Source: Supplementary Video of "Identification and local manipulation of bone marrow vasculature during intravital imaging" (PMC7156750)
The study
The authors image blood vessels in the skull (calvarial) bone marrow of living, anaesthetised, ventilated mice by two-photon microscopy. They stain vessel types with injected dyes and apply drugs locally by dissolving them in the lens immersion fluid on the skull (transcalvarial administration, TCA).

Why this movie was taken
It belongs to the tests of norepinephrine (NE) given by TCA, most likely at 100 µM. Blue should be Alexa Fluor 633, which binds elastin fibres and is used as an artery marker; it also accumulates at bone surfaces. Red is most likely TRITC-dextran injected into the blood to show vessel lumens. The file has no legend of its own, so the colours, the dose and the meaning of the arrow, arrowhead and dotted lines are inferred or unstated. Single panel; the printed clock runs from 0 to about 10 min 9 s. The exact moment of NE addition relative to the clock is not stated. Scale bar 20 µm.

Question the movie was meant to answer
Does local NE change the diameter of vessels in the calvarial marrow, and if so, which vessels and when?

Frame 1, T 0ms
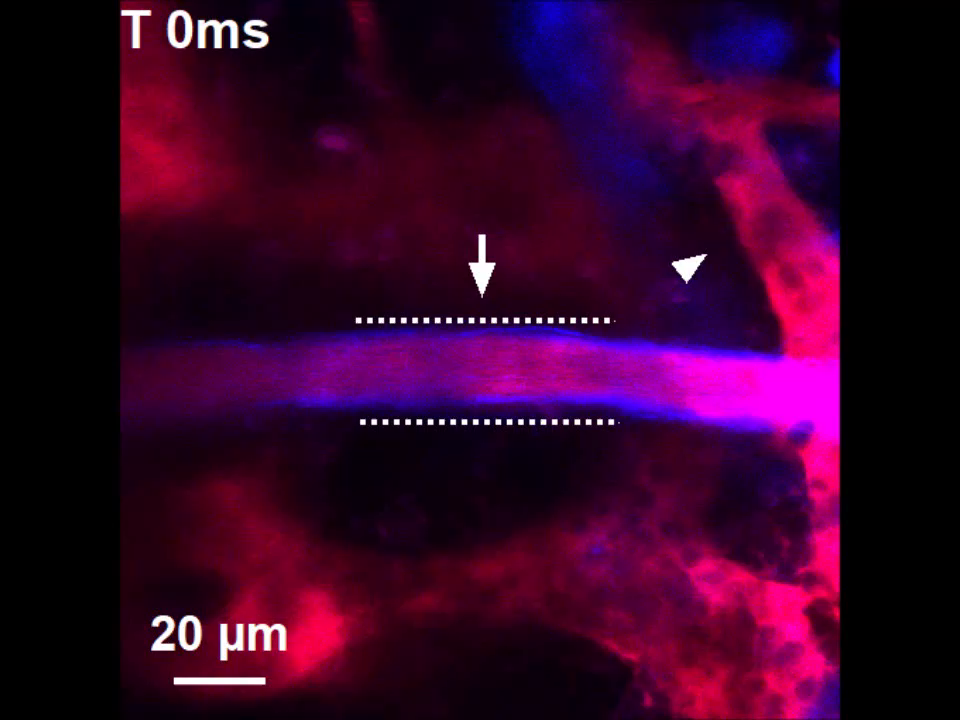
An artery supplies this patch of skull marrow, and its wall is built to change calibre. Alexa Fluor 633 lines both edges of the vessel at the arrow, fitting elastin in an arteriole wall. Smooth muscle, unlabelled here, should wrap around that elastic layer and set the diameter, and so the resistance to inflow. Marrow arterioles drain through transitional capillaries into sinusoids [PMC7308883], wide, thin-walled vessels with little or no contractile muscle. The vessel at the arrowhead is probably a sinusoid, since it is filled with dextran but lacks an elastin outline, as do the irregular channels below the artery.

Norepinephrine is the sympathetic transmitter. In other arteries it acts on α1-adrenoceptors, raises calcium in smooth muscle and narrows the lumen, so the experiment asks whether marrow arteries respond this way while sinusoids do not.

At clock zero the artery is open and perfused. Its dextran-filled lumen is about 14 µm wide at the arrow and 13 µm toward the bright end, with smooth walls and no focal constriction. Round, dextran-excluding shadows in the sinusoid-like vessels are probably blood cells, perhaps visible because flow there is slower. The diffuse Alexa Fluor 633 band above is probably bone surface. This is a starting point, but whether norepinephrine has already reached the vessel is unknown.

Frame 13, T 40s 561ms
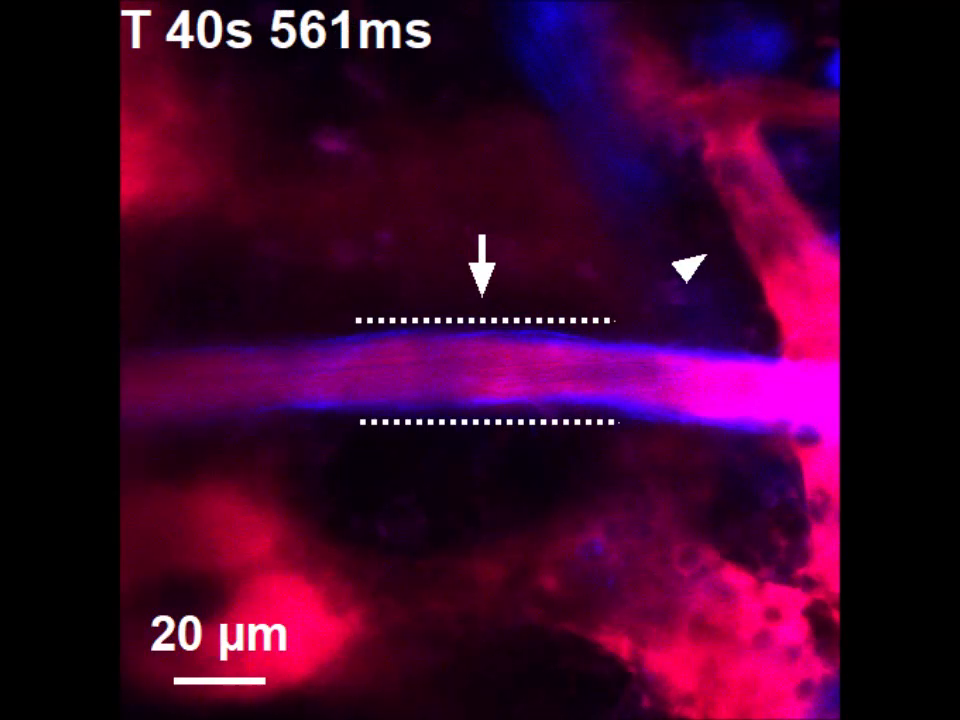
The artery has not clearly constricted in the first 40 s: its lumen is still about 14 µm wide at the arrow and 12–13 µm toward the bright end, and the elastin-lined walls remain smooth. Either norepinephrine has not yet been added, it is still diffusing through the bone, or the smooth muscle has not responded; this interval cannot separate these.

The sinusoid-like channels are where things change. Round, dextran-excluding shadows near the artery's bright end appear, shift and disappear from one time point to the next, and plasma dextran fills more of the channel below. This fits blood cells drifting or pausing in slow flow, which supports the earlier guess. The artery instead shows fine lengthwise streaks, as expected of cells passing too fast to be resolved. The channel at the arrowhead also loses some shadows without clearly changing width. The dextran pool farther along below the artery brightens and broadens, probably through local redistribution of plasma and cells, though a small focus shift could contribute, so I would not call it dilation.

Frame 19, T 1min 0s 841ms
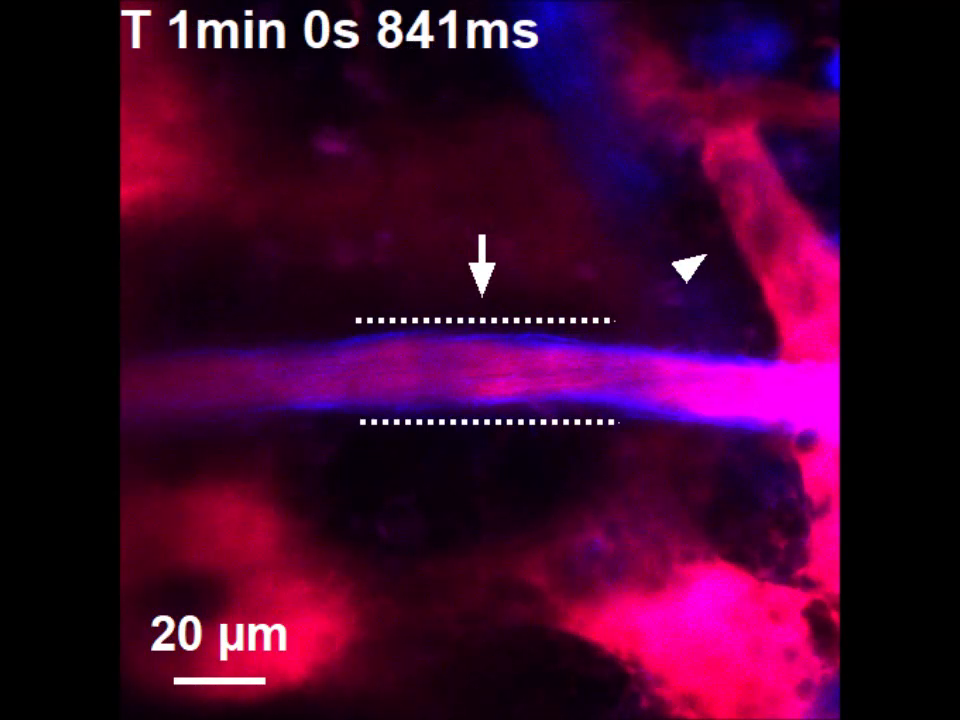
The artery is probably starting to narrow between the arrow and its bright end. Its lumen there falls from just over 12 to about 11.4 µm between 40 s and 1 min, mainly as the upper elastin edge moves inward, while the arrow itself stays near 13 µm. Early smooth-muscle tone would do this, but one small step is not enough to credit norepinephrine. Lengthwise streaks persist, consistent with continued fast flow.

The sinusoid-like channel below is still exchanging its contents. Over two successive time points, dextran-rich plasma spreads through it toward its upper margin, and most of the round cell shadows in its middle disappear. Blood cells have probably been washed onward and replaced by plasma. A lower share of red cells entering from upstream would look the same, and a slight focus change could add to it, so this is not evidence of sinusoid dilation.

One round shadow beside the artery's bright end stays put, unlike its neighbours, so it is probably a cell stuck to the wall or lying just outside it. The channel at the arrowhead regains a few shadows at about the same width.

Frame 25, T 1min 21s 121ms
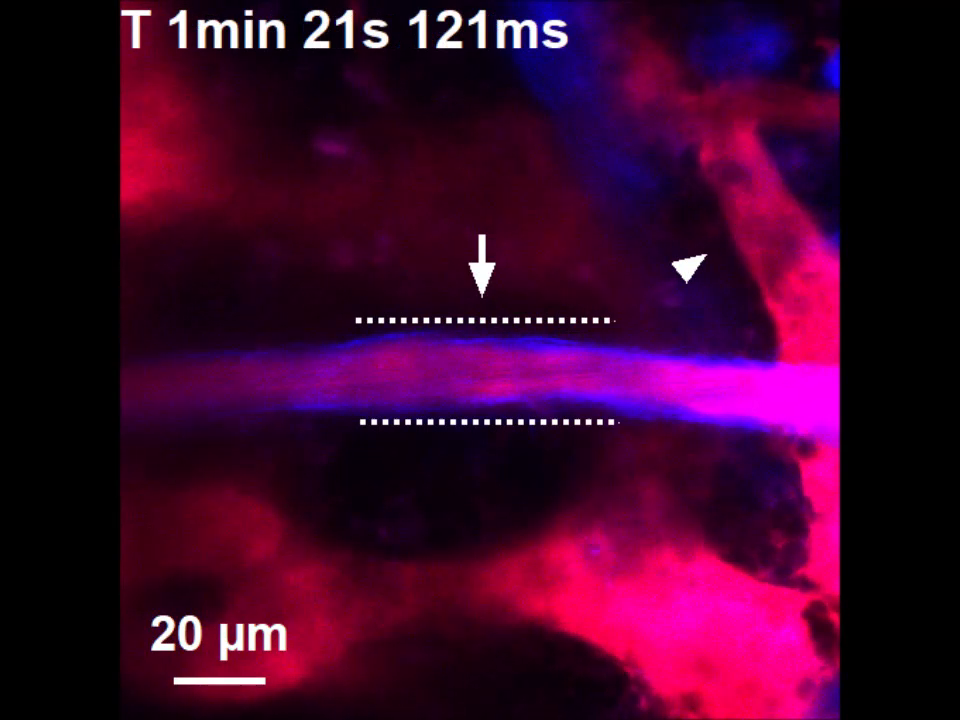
The artery keeps narrowing toward its bright end while holding about 13 µm at the arrow. By 1 min 21 s the lumen beyond the arrow is about 10.6 µm, against about 13 µm at the start, and the elastin lines close in with it. The tissue drifts by only about half a micrometre, and drift would carry both edges together, so smooth-muscle tone building in this segment is the likelier reading. Whether norepinephrine is the cause cannot be told without the dosing time.

The sinusoid-like channel below now shows a continuous dextran-filled link to the pool farther along. Dextran advances slightly in the first ten seconds, then fills much of the previously dim, cell-shadowed connection in the next ten. Plasma has probably replaced a packed group of blood cells in an existing passage. However, the far pool dims as the link brightens, so a small focus shift could have helped bring the link into view. New vessel growth is far too slow to explain it.

The round shadow beside the artery's bright end is now much less distinct, so any attachment was probably brief. The arrowhead vessel keeps about the same width as another cell shadow appears in its upper part.

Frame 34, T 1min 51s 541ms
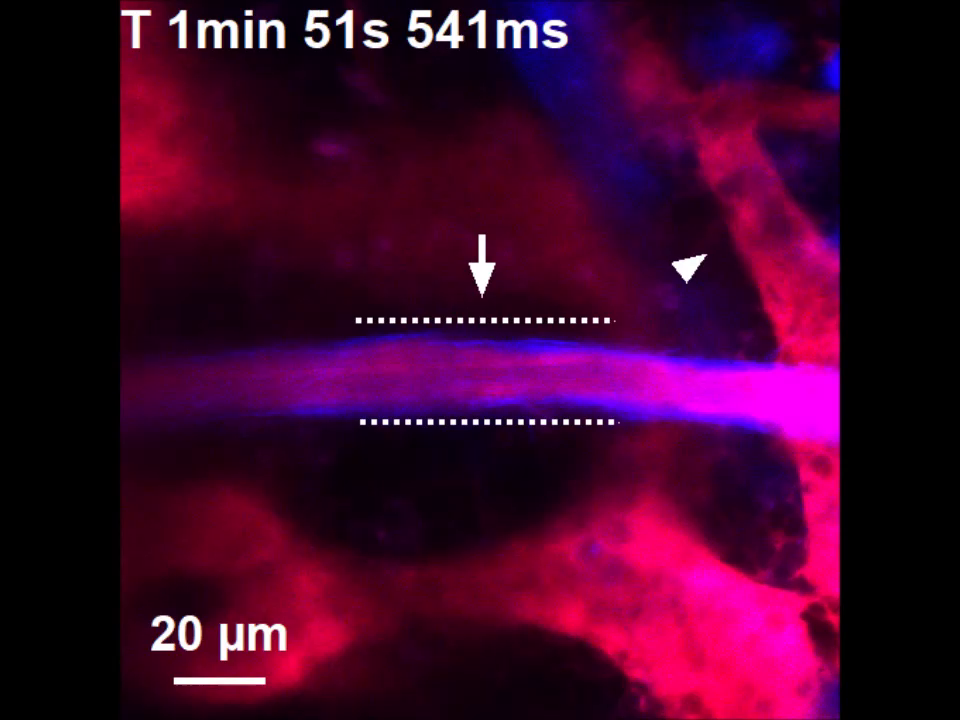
The artery pauses, still narrowed toward its bright end. Its lumen is about 11 µm there and 13 µm at the arrow, no smaller than at 1 min 21 s. Its two elastin edges shift slightly together toward the channel below, as neighbouring tissue does, so that movement is drift rather than new contraction.

The sinusoid-like channel keeps exchanging plasma and blood cells. By 1 min 31 s, dextran has filled a dim, cell-shadowed notch along the channel's upper margin, forming a pointed extension toward the artery that persists through the next two time points. Plasma probably replaced cells in an existing side pocket or branch. The faint signal between this point and the artery could be an out-of-focus branch, and a small focus shift could have revealed it, so neither sinusoid dilation nor leakage is established.

The linking passage remains filled, so its opening was not a momentary gap between cells. Beside the artery's bright end, a round shadow vanishes and another appears by the end, consistent with cells moving through. The arrowhead vessel becomes more mottled at about the same width.

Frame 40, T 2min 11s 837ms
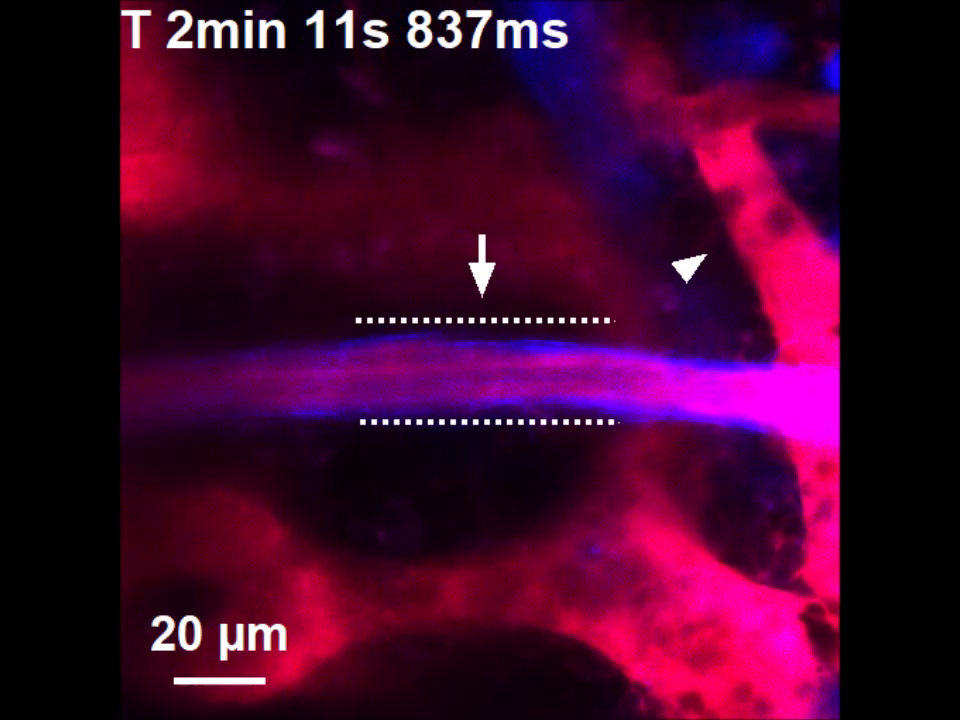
Plasma has displaced much of the blood-cell crowd in the arrowhead vessel, while the artery neither narrows further nor reopens. The mottled dextran signal in the sinusoid becomes bright and nearly even by 2 min 1 s, with one small round shadow near the upper end. Ten seconds later that shadow is gone and two separate ones sit slightly lower, one of them indenting the inner wall. They are about the size of blood cells and could include the same cell carried toward the artery, but the sampling is too sparse to track it. The vessel's width barely changes, so its brightening probably reflects fewer cells per volume of plasma rather than dilation.

In the channel below, a ringed cell-sized profile appears in the link and is gone at the next time point, consistent with a cell passing through. Shadows then return in the wider part and the pointed extension dims, so that pocket's filling was not lasting.

The artery's lumen stays about 13 µm at the arrow and 11 µm toward the bright end, and its streaks persist. The early, local narrowing has therefore lasted without deepening.

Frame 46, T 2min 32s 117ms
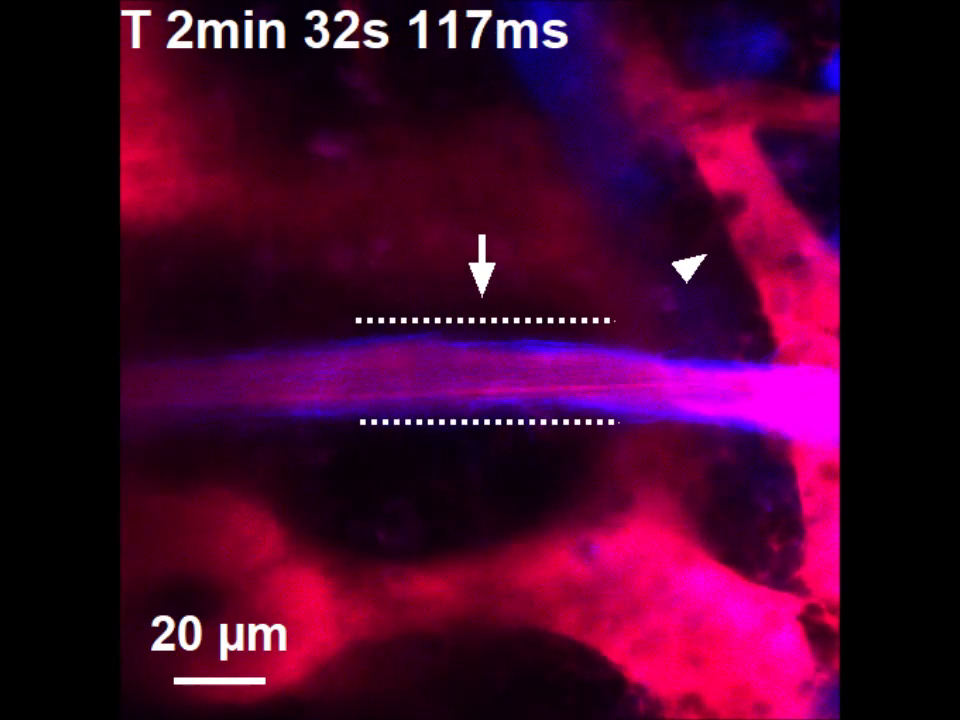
Plasma has again replaced the blood-cell crowd in the channel below the artery, while the artery itself does not narrow further. Dextran fills much of the dim link and wider part by 2 min 21 s, then evens out and brightens further by 2 min 32 s. The channel's lower margin barely moves, so this second clearing in the same place fits intermittent passage of cell-rich and plasma-rich blood better than dilation, though a small focus shift could add to it.

One small shadow with faint Alexa Fluor 633 signal stays near the upper margin at all three time points while its surroundings clear. It is probably a wall-associated cell or a fixed structure rather than a drifting blood cell.

In the arrowhead vessel, one cell-sized shadow hardly moves from 2 min 11 s to 2 min 21 s. By 2 min 32 s it is gone and a fainter one lies about 8 µm nearer the artery, so the cell may have paused and then been carried on. The dark notch against the inner wall persists, perhaps a cell held at the margin. The vessel's width is similar.

The artery's lumen remains about 13 µm at the arrow and 11 µm toward the bright end. A brighter lengthwise streak near its lower wall probably marks plasma-rich flow, so perfusion continues.

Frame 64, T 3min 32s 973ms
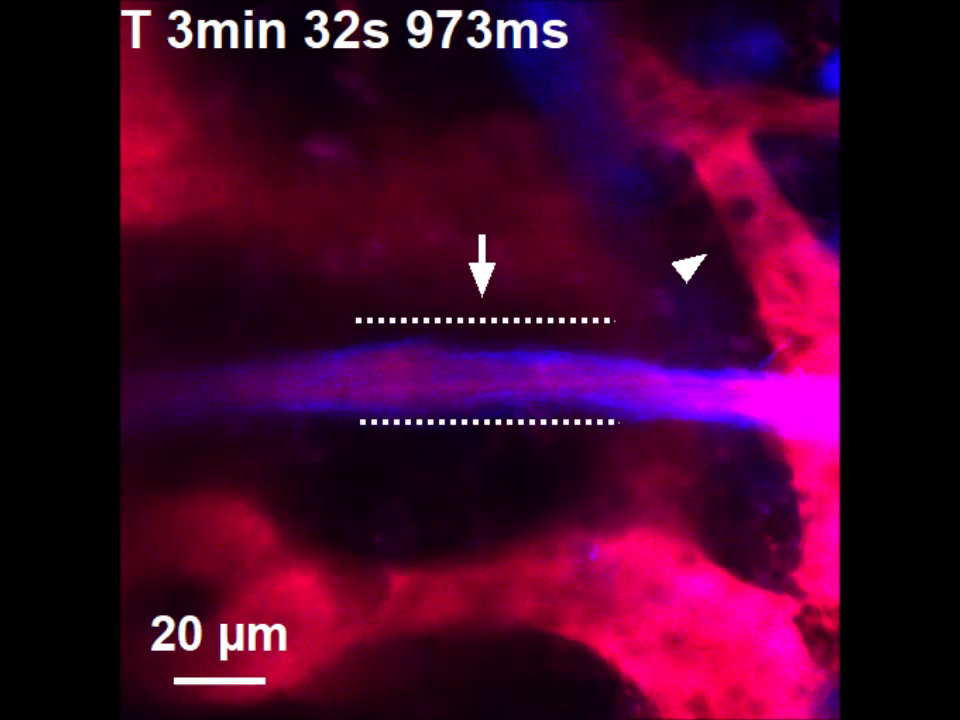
The artery constricts clearly, in a way that fits a norepinephrine response. Its lumen at the arrow falls from about 13 to 10 µm, and toward the bright end from 11 to 9 µm, almost all of it after about 2 min 50 s. The upper elastin edge moves inward most; the lower edge moves inward too, less visibly, because the tissue is drifting slowly the other way. Farther along, toward the dim end, the lumen changes little, so the contraction is regional.

The Alexa Fluor 633 signal strengthens within the narrowed stretch as dextran dims, as expected if shortening smooth muscle crowds the elastin around a smaller lumen. A plain loss of focus should dim both, and nearby bone and marrow keep their pattern, so a focus shift is unlikely to explain this step, although the artery's far end does blur a little.

The arrowhead vessel keeps about the same width, suggesting that the constriction is selective for the artery. The notch at its wall persists for a minute and becomes a round shadow about 2–3 µm farther into the lumen, probably an adherent or crawling leukocyte. Another shadow lingers near the artery for 20–30 s, and one persists in the link below. Reduced inflow might let cells linger, but this is only a guess.

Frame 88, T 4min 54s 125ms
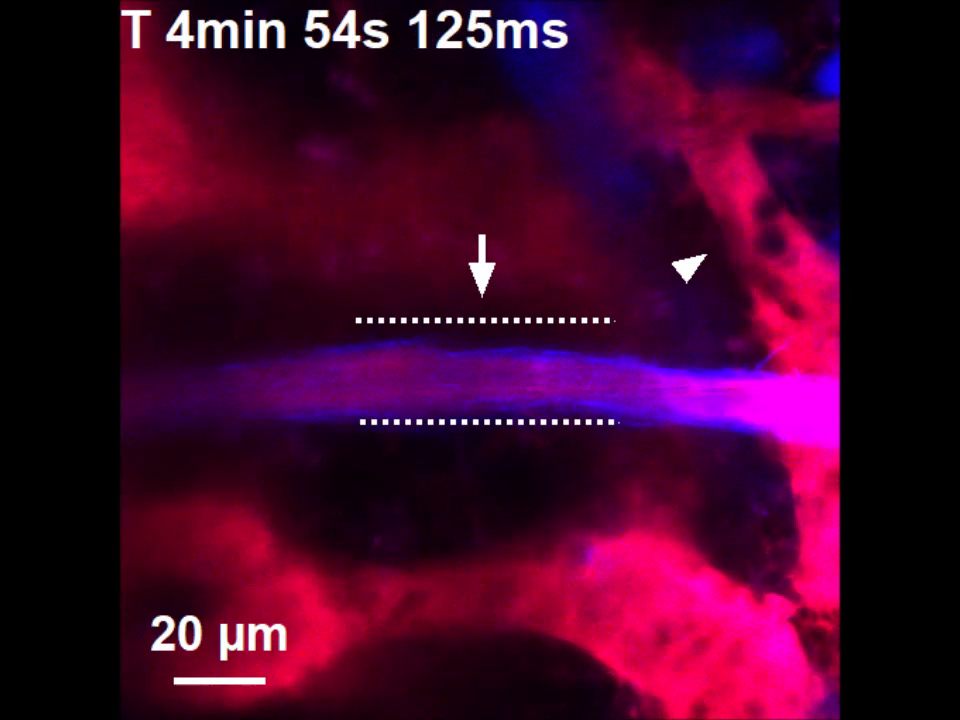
The artery reaches its tightest point at the arrow, then partly relaxes. Its lumen there stays near 9.5 µm from about 3 min 43 s to 4 min 13 s and widens to about 12 µm by 4 min 54 s, with both edges moving outward. Toward the bright end it recovers far less, from about 9 to 9.7 µm, so smooth muscle is holding tone in that segment. Both elastin and dextran show the change and the surrounding tissue pattern does not alter with it, which favours relaxing muscle over focus. Lengthwise streaks return around 4 min 14–24 s, so blood still flows.

In the arrowhead vessel, the persistent round shadow shifts only 3–4 µm toward the artery over the first minute. That is far too slow for a cell carried freely by blood and supports a crawling or adhering leukocyte. By 4 min 54 s two shadows sit there, so either it advanced faster or another cell arrived.

More shadows crowd this vessel's wall near the artery and its upper dextran column looks narrower. Cells displacing plasma, or a focus shift, probably explain this better than sinusoid contraction. The link in the channel below also dims again.

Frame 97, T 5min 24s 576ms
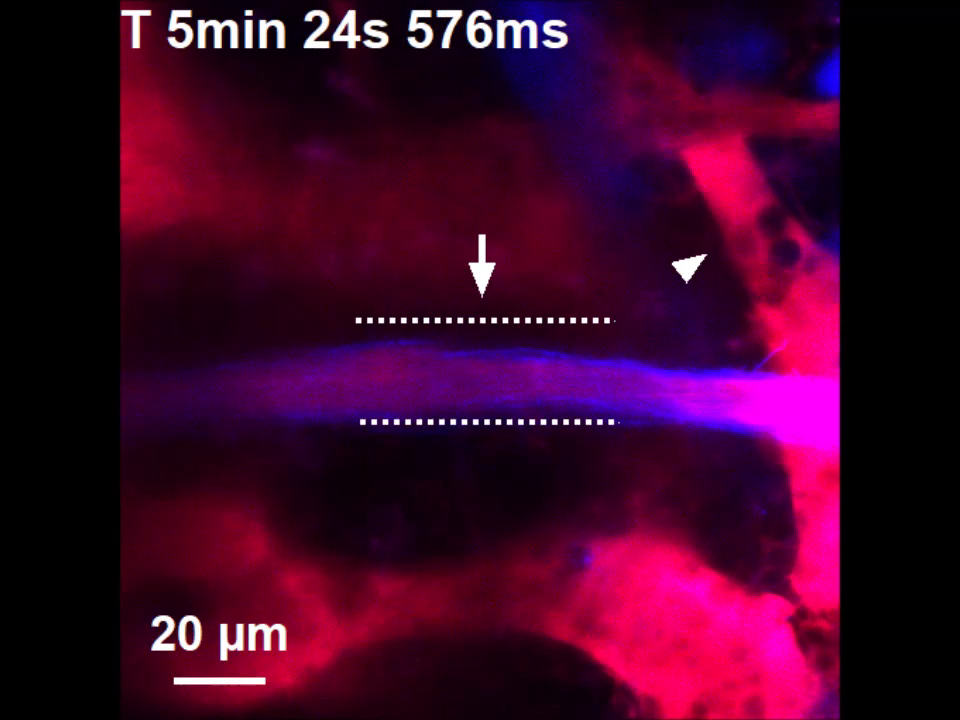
The artery stays constricted, with little further change. Its lumen is about 12 µm at the arrow and 9.5 µm toward the bright end. Just beyond the arrow the elastin lines may lie up to about a micrometre closer by 5 min 24 s, but the lumen narrows by only a few tenths of a micrometre, too little to call new contraction. Faint lengthwise streaks persist near the bright end, so the artery remains perfused.

In the arrowhead vessel, the two cell-sized shadows creep toward the artery together, the leading one by about 4 µm in 30 s, while plasma and fainter shadows change around them. The nearby elastin strand hardly moves, so whole-tissue movement does not explain it. They are probably adherent leukocytes crawling or being nudged by flow. The dextran column above them brightens, dims with passing shadows, then brightens again at about the same width, consistent with changing cell content rather than sinusoid constriction.

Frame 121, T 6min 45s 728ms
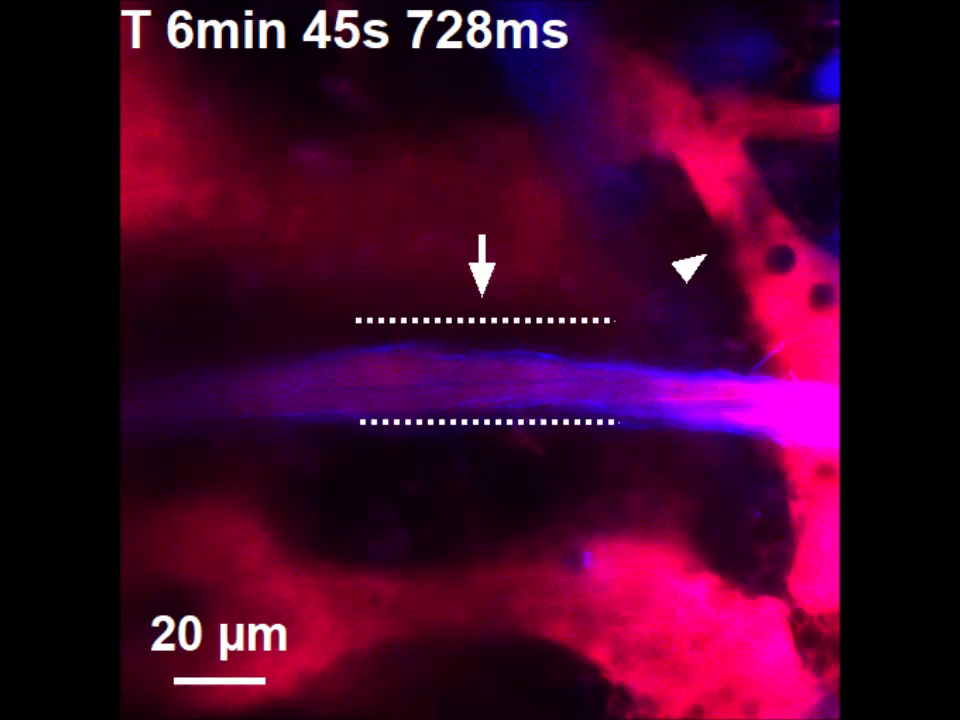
The artery holds its partial constriction while the arrowhead sinusoid carries slow cells past it. The artery's width at the arrow stays around 12 µm, with both elastin edges nearly fixed, so smooth muscle is probably sustaining tone. Lengthwise streaks sharpen by 6 min 45 s, showing that blood still passes through.

In the arrowhead vessel, two shadows join the original pair by 5 min 45 s, then the group breaks up. One cell apparently jumps about 8 µm in 20 s, although a replacement cell is possible, and then almost stops. Another stays still at first, then creeps about 8–9 µm over the interval, mostly after 6 min 15 s. Both travel toward the artery. This stop-and-go motion fits leukocytes intermittently adhering to the endothelium; the shared direction makes flow-assisted creeping as plausible as active crawling.

Later, a dim patch indents the outer side of the dextran column above them while its inner margin stays put. Cells or a focus shift explain this better than sinusoid contraction.

